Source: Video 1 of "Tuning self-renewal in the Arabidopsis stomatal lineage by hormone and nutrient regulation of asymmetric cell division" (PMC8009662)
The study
The authors image the epidermis of living Arabidopsis seedlings, where stomatal lineage cells divide either asymmetrically (giving a small meristemoid and a larger stomatal lineage ground cell) or symmetrically (a guard mother cell giving two guard cells). They study how cell polarity relates to these divisions, using mutants, hormone and sugar treatments.

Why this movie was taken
It is the untreated wild-type (Col-0) reference. It shows the abaxial surface of a cotyledon 3 days post germination, in one merged panel. Green is BRXL2-YFP, a tagged polarity protein under its own promoter; magenta is the cell membrane marker RCI2A-mCherry, under the ATML1 promoter. White arrowheads label asymmetric divisions and yellow arrows label symmetric divisions. Confocal time-lapse, about 40 min between stacks; stacks were projected and drift-corrected. The printed clock (hours:minutes from the first frame) runs from 00:00 to 11:20. Scale bar 10 µm.

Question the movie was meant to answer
Where in the cell is BRXL2-YFP over time, in cells undergoing each type of division?

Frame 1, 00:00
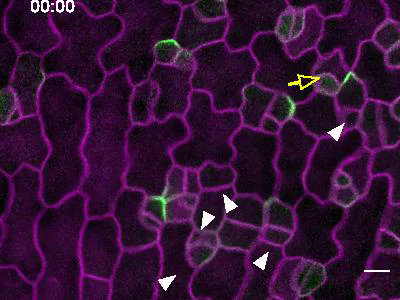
The abaxial epidermis of this cotyledon is still making stomata, so cells at several stages of the lineage sit among pavement cells. From other work, BRXL2 joins BASL and its partners in a cortical crescent before an asymmetric division. The division plane forms away from the crescent, so the larger daughter, the stomatal lineage ground cell (SLGC), inherits it, while the smaller meristemoid keeps stem-like potential. A meristemoid eventually becomes a guard mother cell, which divides symmetrically into two guard cells. The movie asks whether BRXL2 is polarised in both kinds of division.

At the start, a few small lineage cells already hold BRXL2-YFP in a sharp arc along one stretch of cortex. In the cell beside the marked guard mother cell, the crescent lies at the end opposite a small neighbour, probably its meristemoid sister, as expected for an SLGC. The rounded guard mother cell itself has only weak, diffuse signal and no obvious crescent, as do the paired cells that look like young guard cells. The large, lobed pavement cells, including those in the close-up, show the membrane marker but almost no BRXL2, consistent with having left the dividing lineage. One frame cannot tell whether each crescent is newly built or left from an earlier division.

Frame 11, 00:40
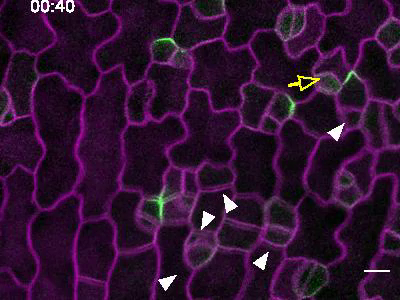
The lineage cells hold their polarity over this first interval. BRXL2-YFP stays on the same stretch of cortex in each strongly polarised cell. The SLGC beside the marked guard mother cell keeps its crescent opposite its small neighbour, and two other polarised cells keep theirs. In the brightest cluster the signal still covers the wall junction and its side arms to the same extent and strength as at the start; a slight doubling of walls in this stack makes the arms look broader. Crescents in adjoining cells may be abutting there, since the membranes are too close to say which cell owns each arm. A persistent crescent probably reflects continued recruitment by the BASL–BRX polarity complex rather than a brief pulse.

No new division wall is clear. The guard mother cell remains undivided, with diffuse, crescent-free signal, and the arrowheads mark some cells that already have a cross-wall.

The pavement cells in the close-up still lack a crescent. Their walls have spread slightly relative to the far side of the field, by roughly 2–3%, which fits tissue expansion, though sample movement could contribute.

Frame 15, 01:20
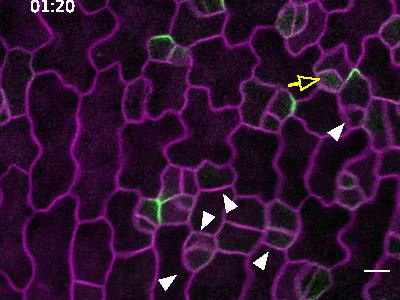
The polarised lineage cells keep their BRXL2-YFP domains while the tissue around them grows, so the crescents seem to be carried along with their own stretch of cortex. The SLGC beside the marked guard mother cell still has its crescent at the corner away from its small neighbour. In the brightest cluster, BRXL2 is now concentrated mainly along one shared wall and its side arms are weaker, although the total signal there has hardly changed, so the cluster is not yet losing its complex.

No new cross-wall has clearly formed. The guard mother cell remains undivided without a distinct crescent, so it shows no sign of polarising before its symmetric division.

The pavement cells keep their lobed outlines and lack crescents as their junctions move apart by another 2–3% or so. A second step in the same direction makes growth more likely than sample movement, probably turgor-driven wall extension.

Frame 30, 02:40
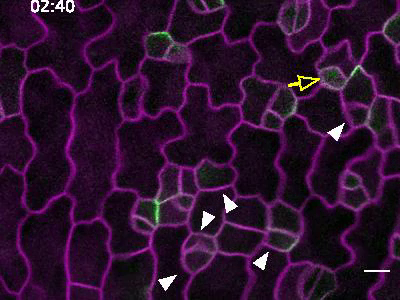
The lineage cells are now diverging: some let their BRXL2-YFP domain decline while others build one. The clearest loss is in the larger cell beside a small neighbour, one pavement cell away from the guard mother cell, whose crescent falls by about a third between 01:20 and 02:40. The polarised cell at the top of the field loses signal mainly from its outer edge, by about a quarter, while the flank nearer its small neighbour nearly holds, so its domain is narrowing from one end. The membrane complex is probably being disassembled, or recruiting less BRXL2, although a shift in focus could add to the loss.

In the arrowhead-marked pair beyond the central cluster, the lower cell, the smaller of the two and so probably the meristemoid, gains BRXL2 along its outer cortex, away from the existing cross-wall. This began faintly by 02:00, so it may be building polarity. Signal also rises on the wall shared by the small marked cell below the SLGC and its elongated neighbour, and in a lineage cell at the margin of view beyond the SLGC. Opposite trends in nearby cells argue against general dimming as the whole explanation.

The brightest cluster and the SLGC beside the guard mother cell keep their domains, the cluster with shorter arms. The guard mother cell remains undivided and crescent-free, no complete new wall is clear, and the tissue keeps expanding slowly.

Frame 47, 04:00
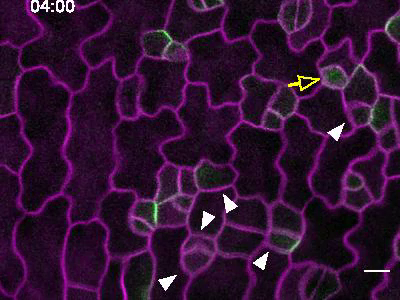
The lineage has now divided: new cross-walls split two cells between 02:40 and 03:20, and both are clear by 04:00. Beside the small marked cell below the SLGC, an elongated cell has cut off a small daughter at one end. BRXL2-YFP strengthens on the wall between the elongated cell's larger daughter and that marked cell, and continues along the larger daughter's lower flank toward the new wall. The signal sits slightly to the larger daughter's side and its interior is the brighter one, so that daughter probably owns most of it. The domain therefore lies on a side wall rather than squarely opposite the small sister.

At the lower edge of the field, a long curved wall grows across another cell, still incomplete at 03:20. BRXL2 was already gathering at the cortex away from this wall at 02:40 and is stronger there in the daughter that keeps it, as expected for an asymmetric division, though the cropped view leaves the size ratio uncertain.

The arrowhead-marked lower cell keeps gathering BRXL2 toward one corner of its outer cortex, supporting the idea that it is building polarity. In the top cell the domain has moved off the outer edge onto the flank beside its small neighbour. The SLGC beside the guard mother cell is losing its long-held crescent, probably by complex turnover.

The guard mother cell looks rounder, but it remains undivided and without a crescent. Pavement expansion continues slowly.

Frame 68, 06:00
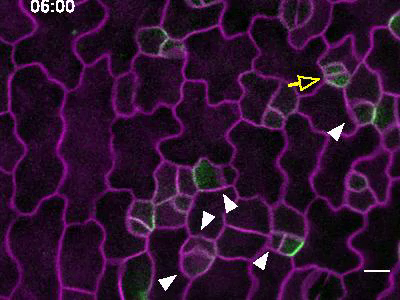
Both kinds of division happen in this interval, with different BRXL2 behaviour. The arrowhead-marked lower cell that had been building a crescent divides first. It was already the small member of an earlier pair, so this is probably an amplifying division of a meristemoid. A faint wall crosses it at 04:40 and is complete by 05:20, leaving BRXL2-YFP on the outer cortex of the larger daughter, opposite the new wall, and little in the small one. Its polarity therefore preceded division and passed to the presumptive SLGC. The nascent wall itself carries a little BRXL2.

The marked cell beside the brightest cluster also cuts off a small, BRXL2-poor daughter at one end, with a first trace of wall at 04:40 and a clear one at 05:20. BRXL2 rises sharply on its opposite edge by 04:40, as the wall appears, and stays more than twice as bright as the strong diffuse signal, so this cell polarises at about the time it divides.

The guard mother cell splits between 04:40 and 05:20 into two similar-sized cells. BRXL2 lines the new wall strongly at 05:20, perhaps through membrane delivery to the cell plate, then is mostly diffuse and peripheral. By 06:00 one daughter is modestly brighter along its outer rim, but neither has a compact crescent.

Meanwhile the crescent in the brightest cluster fades by 06:00 and the SLGC's is gone. The top cell's weakens on the flank beside its small neighbour, probably as older complexes turn over.

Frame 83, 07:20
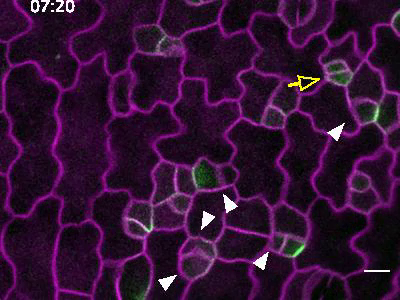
The lineage is between divisions: no new cross-wall appears, and the recently born daughters are holding or settling their polarity. The larger daughter of the lower arrowhead-marked division keeps a sharp BRXL2-YFP arc on its outer cortex about 2.5 hours after its wall formed, with little signal in its small sister. The complex is therefore retained in the presumptive SLGC well after division. Below the guard mother cell's daughters, BRXL2 also stays strong on the wall between the small marked cell and the elongated cell's larger daughter. The signal no longer sits to the elongated cell's side, and the small cell's interior has brightened to match, so that cell, probably a meristemoid, may now contribute its own domain.

In the marked cell above the central group, BRXL2 keeps increasing both inside the larger daughter and on the edge opposite its small sister, where it is about twice as bright. This daughter is polarised, but much of its protein is not yet at the cortex. In the rounded two-arrowhead cluster, the lower cell slowly gains BRXL2 along its outer cortex, the side that was faintly marked at the start.

The two guard mother cell daughters, now presumptive young guard cells, stay similar in size, with diffuse BRXL2. One is about a quarter brighter along its outer rim, far from the compact crescents of the asymmetric divisions.

Older domains differ: the top cell's fades further, while the lower-left cluster retains a small focus at its wall junction. Pavement cells keep expanding by another 2–3%, without crescents.

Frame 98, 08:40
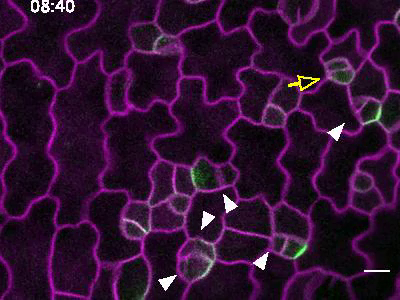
The lineage is polarising again, and more cells divide. The small arrowhead-marked cell just below the guard mother cell's daughters, probably the SLGC's meristemoid sister, spreads BRXL2-YFP from its side wall around the adjoining corner onto its lower edge, which was brightening at 08:00 before any wall was visible. A slanting wall becomes distinct by 08:40, cutting off a small, BRXL2-poor daughter on the opposite side. Polarity again precedes an apparent amplifying division and is inherited by the larger daughter. The lower edge faces a BRXL2-free pavement cell, so the dividing cell must own that part of the domain.

In the marked cell above the central group, BRXL2 strengthens by about a fifth on the edge opposite the small sister while the diffuse signal holds, so the crescent present since its division is being reinforced.

The two-arrowhead cluster consists of two adjoining cells, separated by a wall since the start. Both now gain BRXL2 on the same outer flank, most steeply at 08:40, and a faint new wall appears in the lower one on the opposite side. An asymmetric division is therefore beginning there after the cell polarised.

The presumptive young guard cells stay similar in size and lose some diffuse signal without forming a crescent. The residual focus in the lower-left cluster fades, while the older SLGC arc in the lower marked pair persists. Pavement expansion continues.

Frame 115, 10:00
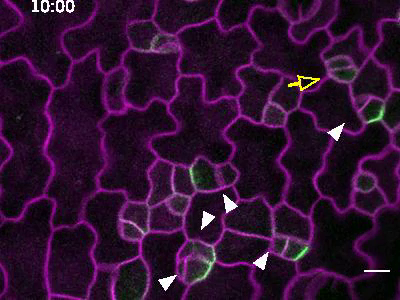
The lineage completes one more asymmetric division and begins another. In the lower cell of the two-arrowhead cluster, the wall that was faint at 08:40 is complete by 09:20, cutting off a narrow daughter at one side. BRXL2-YFP strengthens into a long arc on the far cortex of the larger daughter, with little in the narrow one. Since BRXL2 had been collecting on that side before the wall appeared, the larger daughter probably inherited an existing domain and kept recruiting to it. The older wall still separates the upper cell, which carries BRXL2 on the same outer flank and shows a first faint new wall on the opposite side at 10:00.

The larger daughter below the young guard cells keeps strong BRXL2 around its outer corner, and its lower edge now exceeds the side wall. In the marked cell above the central group, the edge crescent holds steady while the diffuse signal falls by about a quarter, so the crescent stands out more sharply. The interior pool is probably being lost faster than the cortical one. The older lower-pair arc persists.

A small round cell at the far side keeps its weak, even BRXL2 without a crescent. The paired young guard cells stay similar in size and unpolarised as they dim, and the pavement cells keep expanding slowly.

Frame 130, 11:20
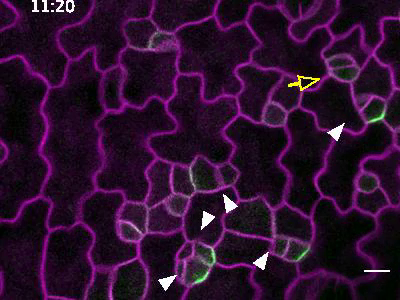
The lineage finishes a pair of asymmetric divisions while older polarity domains wane. In the two-arrowhead cluster, the upper cell's new wall is clear by 10:40, so it too has cut off a small daughter, next to the narrow daughter already cut off below. BRXL2-YFP lines the outer cortex of both larger daughters and is scarce in both small ones. The two adjoining cells were therefore polarised the same way, perhaps through a shared positional or mechanical cue.

The larger daughter below the young guard cells now concentrates BRXL2 on its lower outer edge, as the side wall it shares with the elongated cell's daughter dims. In the marked cell above the central group, the diffuse signal drops further, to less than half its peak. The edge crescent weakens only at 11:20, by about a sixth, and remains about five times brighter than the interior, so it is still present some six hours after division. The lower-pair arc also weakens, by roughly a fifth, but persists more than six hours after division.

A larger cell beside the lower pair gains faint diffuse BRXL2 and a little along one wall, perhaps returning toward division.

The young guard cells dim further without a crescent, completing the contrast with asymmetric divisions. The small round cell stays diffuse and undivided, and pavement cells keep expanding; the imaged tissue has grown by more than 40% in area since the start.

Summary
The stomatal lineage makes small, stem-like cells by asymmetric division and guard cells by symmetric division. Early on (00:00–02:00), several lineage cells carried BRXL2-YFP crescents, while pavement cells lacked them. Most of these older domains had faded by 04:40–08:40, probably through complex turnover; one first moved along its cell's cortex.

Asymmetric divisions came in succession. An elongated cell beside the small marked cell below the SLGC, and another at the lower edge of the field, divided at about 03:20. The polarised lower cell of the lower pair followed at 04:40, and the marked cell above the central group by 05:20. The small cell below the young guard cells had a distinct wall at 08:40. The two adjoining cells of the rounded cluster finished dividing by 09:20 and 10:40. Two of the dividing cells were themselves small members of earlier pairs, so these were probably amplifying divisions of meristemoids. In nearly all cases, BRXL2 was strongest in the larger daughter, on cortex away from the new wall.

The marked guard mother cell divided equally between 04:40 and 05:20, and its daughters, presumptive young guard cells, dimmed without forming compact crescents. The tissue expanded throughout, by more than 40% in area.

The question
In asymmetric divisions, BRXL2-YFP forms a one-sided cortical domain away from the new wall, before or as the wall appears, and the larger daughter keeps it. The lower pair shows this best: the domain builds from 02:00, the wall appears at 04:40, and the crescent lies in the larger daughter at 06:00, 08:40 and 11:20. In other work, the partner protein BASL likewise polarises a few hours before cytokinesis and stays polarised for more than six hours after it (PMC8512303). The rounded cluster agrees (07:20–11:20). In the marked cell above the central group, the edge domain rises with the wall at 04:40, under a strong diffuse signal, and is still clear at 11:20.

In the symmetric division, BRXL2 is diffuse with some peripheral signal and briefly marks the new wall strongly. It never forms a compact crescent (00:00, 06:00, 11:20), although one daughter is modestly brighter along its outer rim after division. Signal on a nascent wall is not unique to this division, since a fainter trace appears in the lower pair at 04:40.

The movie answers clearly for asymmetric divisions but only partly for symmetric ones, because just one is marked. Forty-minute intervals and shared walls limit timing and ownership.

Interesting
1. The adjoining cells of the rounded cluster, probably sisters, both placed BRXL2 on the same side and cut off small daughters on the other (07:20–11:20). The lower cell had faint BRXL2 on that same flank at 00:00, which faded before returning. A shared positional or mechanical cue, or a remembered site, could align them. I am fairly sure of the alignment, but it is one pair. Lineage tracing many sister pairs, and ablating neighbours, would test this.

2. Below the young guard cells, one shared wall may have been used by two cells in turn. At 04:00 the signal sat slightly to the side of the elongated cell's larger daughter, which was also brighter inside. By 08:40 the small marked cell was the brighter one, and its domain reached around a corner its neighbour does not touch, before its own wall was visible. Polarity in one cell may influence its neighbour, or the overlap may be chance. The shifts are about a tenth of a micrometre, so I am only moderately sure. Mosaic labelling would settle ownership.

3. The crescent of the top cell moved: between 00:00 and 05:20 its outer edge emptied while the flank beside its small neighbour stayed bright, before fading too. The lower pair's arc stayed in place for more than six hours after division. A moving domain might be reorienting for a later division or dissolving from one end. The change is clear, but its meaning is a guess, and no division followed here. Longer tracking with fate markers, plus photobleaching, would test it.

